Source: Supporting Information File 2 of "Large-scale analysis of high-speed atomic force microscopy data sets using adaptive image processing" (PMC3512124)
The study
The authors develop an automated algorithm that removes tilt, scanner bow and line-to-line height offsets from atomic force microscopy (AFM) images, and test it on gratings and lipid membranes.

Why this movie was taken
It is the high-speed test on a changing model membrane. There are no cells: the sample is a synthetic bilayer of two phase-segregated lipids, DLPC and DPPC (nominal molar ratio 1:2), on mica in fluid, scanned by a tapping tip. Colour is height in nanometres, not fluorescence: blue is the lower DLPC, gold the higher DPPC; the paper does not say what white spots are. One panel, fully corrected with the lower level as background, including a vertical median correction for scanner ripple; the black strip at right carries no image. Each image is 4 µm wide, 256 lines at 78 lines/s, about 3 s per frame, 30 frames. Faint horizontal streaks may be scan artefacts.

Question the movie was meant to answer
Do the DPPC domains change in shape, size or number during repeated scanning, and if so, how and where?

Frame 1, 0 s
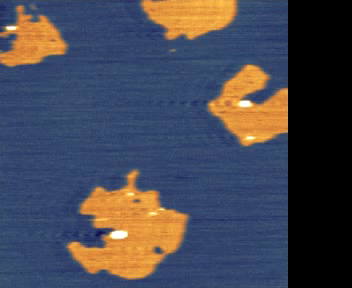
This supported bilayer has separated into two phases, because its two lipids pack differently. DPPC has 16-carbon chains and melts near 41 °C, so at room temperature, probably the condition here, it should form a stiff, ordered gel. DLPC has 12-carbon chains, melts near 0 °C and stays fluid. The straighter, longer DPPC chains make a thicker membrane, and this height step lets the tip tell the phases apart. Line tension, the energy cost of the boundary, favours short, rounded edges, but slow gel lipids and drag from the mica can preserve irregular shapes. Repeated scanning asks whether DPPC domains rearrange, by lipid exchange with the DLPC or perhaps by tip disturbance.

At the start, four large DPPC domains, three cut off by the field edge, and one tiny island lie in continuous DLPC. DPPC covers only a minority of this area despite its nominal excess, so the field may not represent the whole sample. The lowest domain, roughly 1.7 µm across, carries a thin stalk, a deep bay and two small holes at DLPC height; another domain wraps around a DLPC inlet. Such long boundaries suggest shapes that have not relaxed to equilibrium. The tallest spots, of unknown identity, may be adsorbed material. One frame cannot show whether any edge is moving.

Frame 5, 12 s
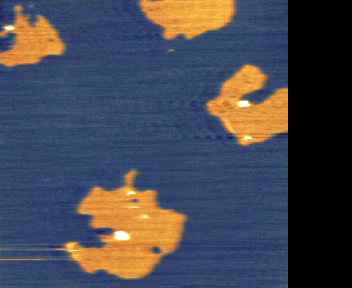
Three of the four DPPC domains keep their shapes over these 12 s, as expected if gel lipids rearrange slowly and the mica adds drag. The stalk, the deep bay and both holes in the lowest domain persist, and no domain merges or splits. The corner domain is the exception. The ledge inside its notch, beside the stalk-like spike, is being cut back, and its other inner edge has retreated a little, costing it roughly 3% of its area. A faint patch beyond the notch also weakens. Loss that deepens a notch lengthens the boundary, so line tension is an unlikely cause; the tip may be trimming loosely supported gel.

What moves most is the tall material on top. Small peaks near the lowest domain's shoulder smear, fade and reappear farther inward, while the largest shifts roughly 70 nm away from the bay relative to the domain. This supports loosely adsorbed material, probably nudged by the tip, rather than part of the gel. By 12 s, the lobe below the bay has gained a raised tip, with streaks across the adjoining DLPC. Material may be catching there, or the tip may be disturbing the edge; brief tracking errors could also make the streaks.

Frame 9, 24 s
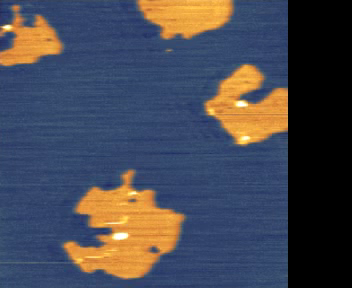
The tip, probably, keeps trimming one DPPC domain while the other three remain locked in shape. The ledge inside the corner domain's notch is now mostly gone, leaving the notch wide and square beside a thinner spike, and the opposite inner edge has also retreated. About 8% of that domain's area has been lost since the start, with nothing regained, whereas the lowest, top and inlet domains still match their first outlines. Why only this domain yields is unclear, since the equally slender stalk on the lowest domain persists, as do the bay, the two holes and the tiny island.

The tall material continues to rearrange over the gel. The raised cap and streaks at the lobe below the bay are gone by 18 s, leaving the lobe's outline intact. This favours transient material or a tracking error there over lasting tip damage. By 24 s, a new row of short, tall streaks crosses that lobe, probably material being dragged along the scan lines, perhaps including some from the cap.

Another small peak smears and ends up roughly 200–300 nm nearer the bay, relative to its domain, while the largest peak now stays put. The deposits therefore seem to differ in how firmly they are held.

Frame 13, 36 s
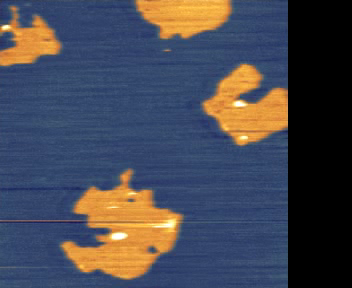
Most of the gel framework holds while loose material keeps hopping across it. On the lowest DPPC domain, the peak above the bay is gone by 27 s, and at 30 s a small peak appears on the domain's upper half, a little over 0.2 µm away, where it is seen again at 36 s. This may be the same material moved by the tip, though the gap in sightings prevents tracking it. The lobe's streaks are gone by 30 s. By 36 s a second, tall and smeared deposit appears on the opposite shoulder, about 0.7 µm from the lost peak; its source is unknown.

Streaks crossing the bay's upper level at 30 and 36 s run onto DLPC, yet the bay outline is intact at 33 s. They last only a few scan lines, tens of milliseconds, so brief snagging, lost tracking or line-levelling error is likelier than membrane rupture.

The largest peak and the one beside the other domain's inlet stay fixed, suggesting firmer attachment. Lasting deposits are seen only on DPPC; perhaps fluid DLPC gives them less hold. The corner domain goes on eroding: its spike narrows along its whole length and the edges around it retreat, bringing the loss to about an eighth of its area since the start. The other domains' outlines, the stalk, both holes and the tiny island persist.

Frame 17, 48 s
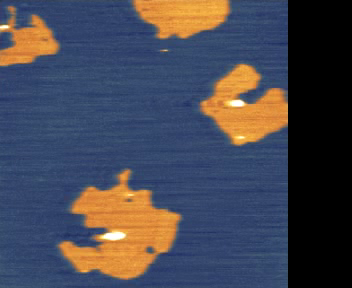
The three other DPPC domains still hold their outlines, but the corner domain's spike is being cut through near its base. Its lower part fades at 42 s and is nearly severed at 45 s; a thin, low connection is seen at 48 s. That domain has now lost about 15% of its starting area, though the notch itself has almost stopped widening since 42 s.

Material on top is still redistributed. On the lowest domain, the tall deposit on the far shoulder is gone by 39 s. Only a weak raised patch shows there at 42 s, and the edge beneath is intact, so this was probably loose material swept along by the tip rather than a change in the gel. The small peak on the domain's upper half lasts through 45 s and is missing at 48 s.

At 48 s the largest peak abruptly lengthens from about 240 to 350 nm toward the bay, covering the base of the gel spur there. It may have gained the missing material or been smeared. However, the inlet peak on the other domain had already broadened toward the same side at 45 s, and the gel's step dips slightly at 48 s, so altered tip shape or tracking could contribute. The firm attachment I inferred earlier is now less certain.

Stalk, bay, both holes and tiny island persist, although the island is faint at 45 s. All the domains shift together by about 30 nm, which indicates scanner drift, not lipid flow.

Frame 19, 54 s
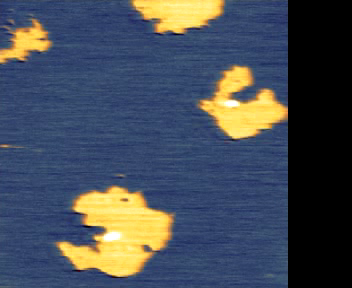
The DPPC gel is now losing area at the edges of every domain, probably because the tip is pressing harder and cutting or dragging lipid away. The first sign comes at 51 s: small peaks vanish together from the corner domain, the inlet domain's lower corner and the base of the stalk, the corner spike is fully severed, and the gel stands slightly taller. The tiny island is still there, about as faint as at 45 s. By 54 s the island is gone, the spike is reduced to scraps and the stalk to a speck near its former tip. Within that one frame the three larger domains each lose roughly 10–15% of their visible area and the corner domain about 30%. The inlet domain's upper lobe narrows by roughly 100 nm, and the gel between the lowest domain's lower hole and its edge has nearly or fully opened.

At 54 s all the domains stand much taller above the DLPC. A harder-pressing tip could explain this too: imaging force compresses soft bilayers (PMC3588056), and in other work pure DLPC bilayers break under about 2 nN against about 22 nN for DPPC gel (PMC5192414). The tip may thus be denting, or even piercing, the fluid phase, although altered tip shape or tracking could contribute. Narrow troughs below DLPC level now line one flank of many edges; they may be a tip response or brief gaps.

Edges stepped along scan lines and losses concentrated in thin features favour mechanical erosion over line-tension rounding or melting. The displaced lipid's fate is unseen. The two largest peaks remain, so they are apparently held more firmly than the small ones.

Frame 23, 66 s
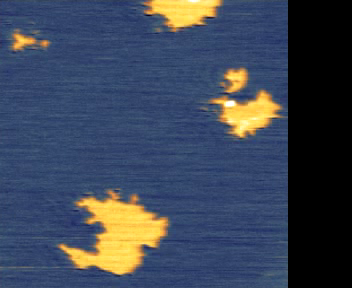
The tip is still cutting the DPPC gel back from its edges, and thin parts go first. The inlet domain's neck thins from 60 s and is severed by 66 s, making one domain two. Both holes in the lowest domain have opened into edge notches by 63 s. The corner domain shrinks to a ragged scrap roughly 0.5 µm long. The edges sharpen into spurs rather than rounding, so line tension is not driving this.

The vacated areas read at the same level as the surrounding DLPC, so fluid lipid has probably flowed in, unless the tip now pierces the fluid phase and reads the same lower level everywhere. The only deeper features are narrow troughs, one to a few scan lines wide, on the same flank of each domain. Most change from frame to frame as the edge moves, so they are more likely a tip response at the steep edge than lasting holes.

At 60 s, the lowest domain's largest peak is drawn into a tall band. A faint track crosses the DLPC to a second band on the top domain, where a peak remains at the field edge through 66 s after the original has gone. The tip probably pushed one particle line by line for about 3.5 µm within a single frame. Its faintness over DLPC is unexplained, perhaps because it sinks there. That peak was therefore not held firmly; the inlet peak persists.

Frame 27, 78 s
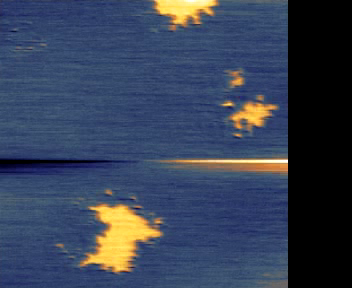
The tip keeps stripping DPPC from every exposed gel edge, and narrow or small pieces disappear first because little gel supports them. Over these 12 s the lowest domain's edges typically retreat by about 70 nm, and by more than 120 nm along about a quarter of their length, so it loses over a third of its area. The lobe below its bay thins, then breaks by 75 s. The corner scrap is two specks by 72 s and only faint streaks by 78 s, while the inlet domain's severed lobe dwindles to a fragment. No domain grows, so lipid is not visibly passing from small domains to large ones. Thermal melting could also shrink them all, but the jagged edges still favour mechanical loss.

Some specks outlast the gel that joined them, including the tip of the lost lobe. They stay near their old positions, perhaps pinned to the mica. The inlet peak likewise stays put through 75 s, then by 78 s is much lower on a detached islet, so its hold was only temporary.

The intense band across the DLPC at 78 s is probably a tracking or line-levelling error, not a membrane change.

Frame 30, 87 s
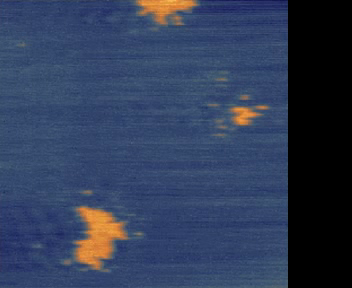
The remaining DPPC gel keeps eroding through 84 s, then its shapes nearly hold to 87 s. The lowest domain loses its outer spur and the connection to its lower tail by 84 s, leaving isolated specks. The inlet domain shrinks to a small core among scraps. The lone speck above the lowest domain survives throughout, which supports local pinning to the mica.

At 84 s the gel's height above DLPC falls on every domain, and at 87 s it falls again, so this is not local thinning. The narrow troughs beside the edges disappear at the same time, at 84 s. A lighter-pressing tip could explain the smaller step, reversing the rise at 54 s, as well as the missing troughs and the slower loss after 84 s. However, smearing along the scan lines at 87 s suggests poorer tracking, which could also lower the height and hide small losses. The pieces' joint shift of 200–260 nm along the scan direction is probably a scanner offset, not lipid flow.

By this last frame, DPPC covers about 3.5% of the field, down from about 19%. The gel has gone from slow trimming of one domain to fragmentation and loss of all of them from 54 s, most likely through scanning itself.

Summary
This supported bilayer holds thick DPPC domains, probably gel, in thinner, fluid DLPC. Slow gel lipids and mica drag can preserve irregular edges despite line tension. From 0 to 48 s three domains kept their outlines, but the corner domain was steadily trimmed, losing about 15% of its area as its notch widened and its spike was nearly cut through. Tall deposits meanwhile smeared, moved or vanished, probably pushed by the tip.

At 51 s small deposits vanished from three domains together and the corner spike was severed. By 54 s the tiny island and stalk were lost, every domain was shrinking, and all stood much taller above the DLPC, consistent with a harder-pressing tip. The lowest domain's holes opened into notches by 63 s, the inlet domain split by 66 s, and the corner domain dwindled to specks by 72 s. By 87 s the lowest domain had shrunk from about 1.7 to 0.7 µm across, and DPPC cover had fallen from about 19% to 3.5% of the field. Edges stayed jagged and no domain grew, favouring mechanical erosion over line-tension rounding or lipid exchange. The lower step heights at 84–87 s may reflect lighter force or poorer tracking.

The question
Yes, the DPPC domains change in shape, size and number, in two phases. From 0 to 48 s only the corner domain clearly loses gel, slowly and mainly at its notch and spike. From 54 s, after the first signs at 51 s, exposed edges everywhere retreat, with thin necks, stalks and small islands going first. Number changes both ways: fragmentation adds pieces and erosion removes them. No merging is visible.

The movie answers whether and where clearly, best by comparing 0, 48, 66 and 87 s. It answers how only partly: scanning is the likely cause, but there is no force record or unscanned control area, and the displaced lipid is never seen.

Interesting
General gel loss starts abruptly after about 50 s, together with the taller step. Gel edges may withstand tapping until a force threshold is passed. The corner domain's earlier trimming suggests that the threshold differs between places, or that weak spots yield at any force. I am moderately confident; a changed tip is an alternative. Stepping the force up and down while recording it, then imaging a wider field to compare unscanned domains, would test this.

Some specks outlast the gel around them, such as the one above the lowest domain. They may be gel pinned to mica, or another, more firmly bound material. My confidence is low to moderate. Force spectroscopy on the specks, and repeats on a polymer-cushioned bilayer, could distinguish these.

Vacated areas read at DLPC height, apart from narrow troughs along one flank of the edges that are probably a tip response. Fluid DLPC probably flows in within a frame or so, healing the membrane. But lipid melted or mixed in place could look similar, and a hard-pressing tip that pierces DLPC, which breaks under far less force than DPPC gel in other work (PMC5192414), would hide any gap. I have low to moderate confidence in healing. Rescanning the same area at low force, with labelled DLPC and DPPC in simultaneous fluorescence, would show the fate of each lipid.

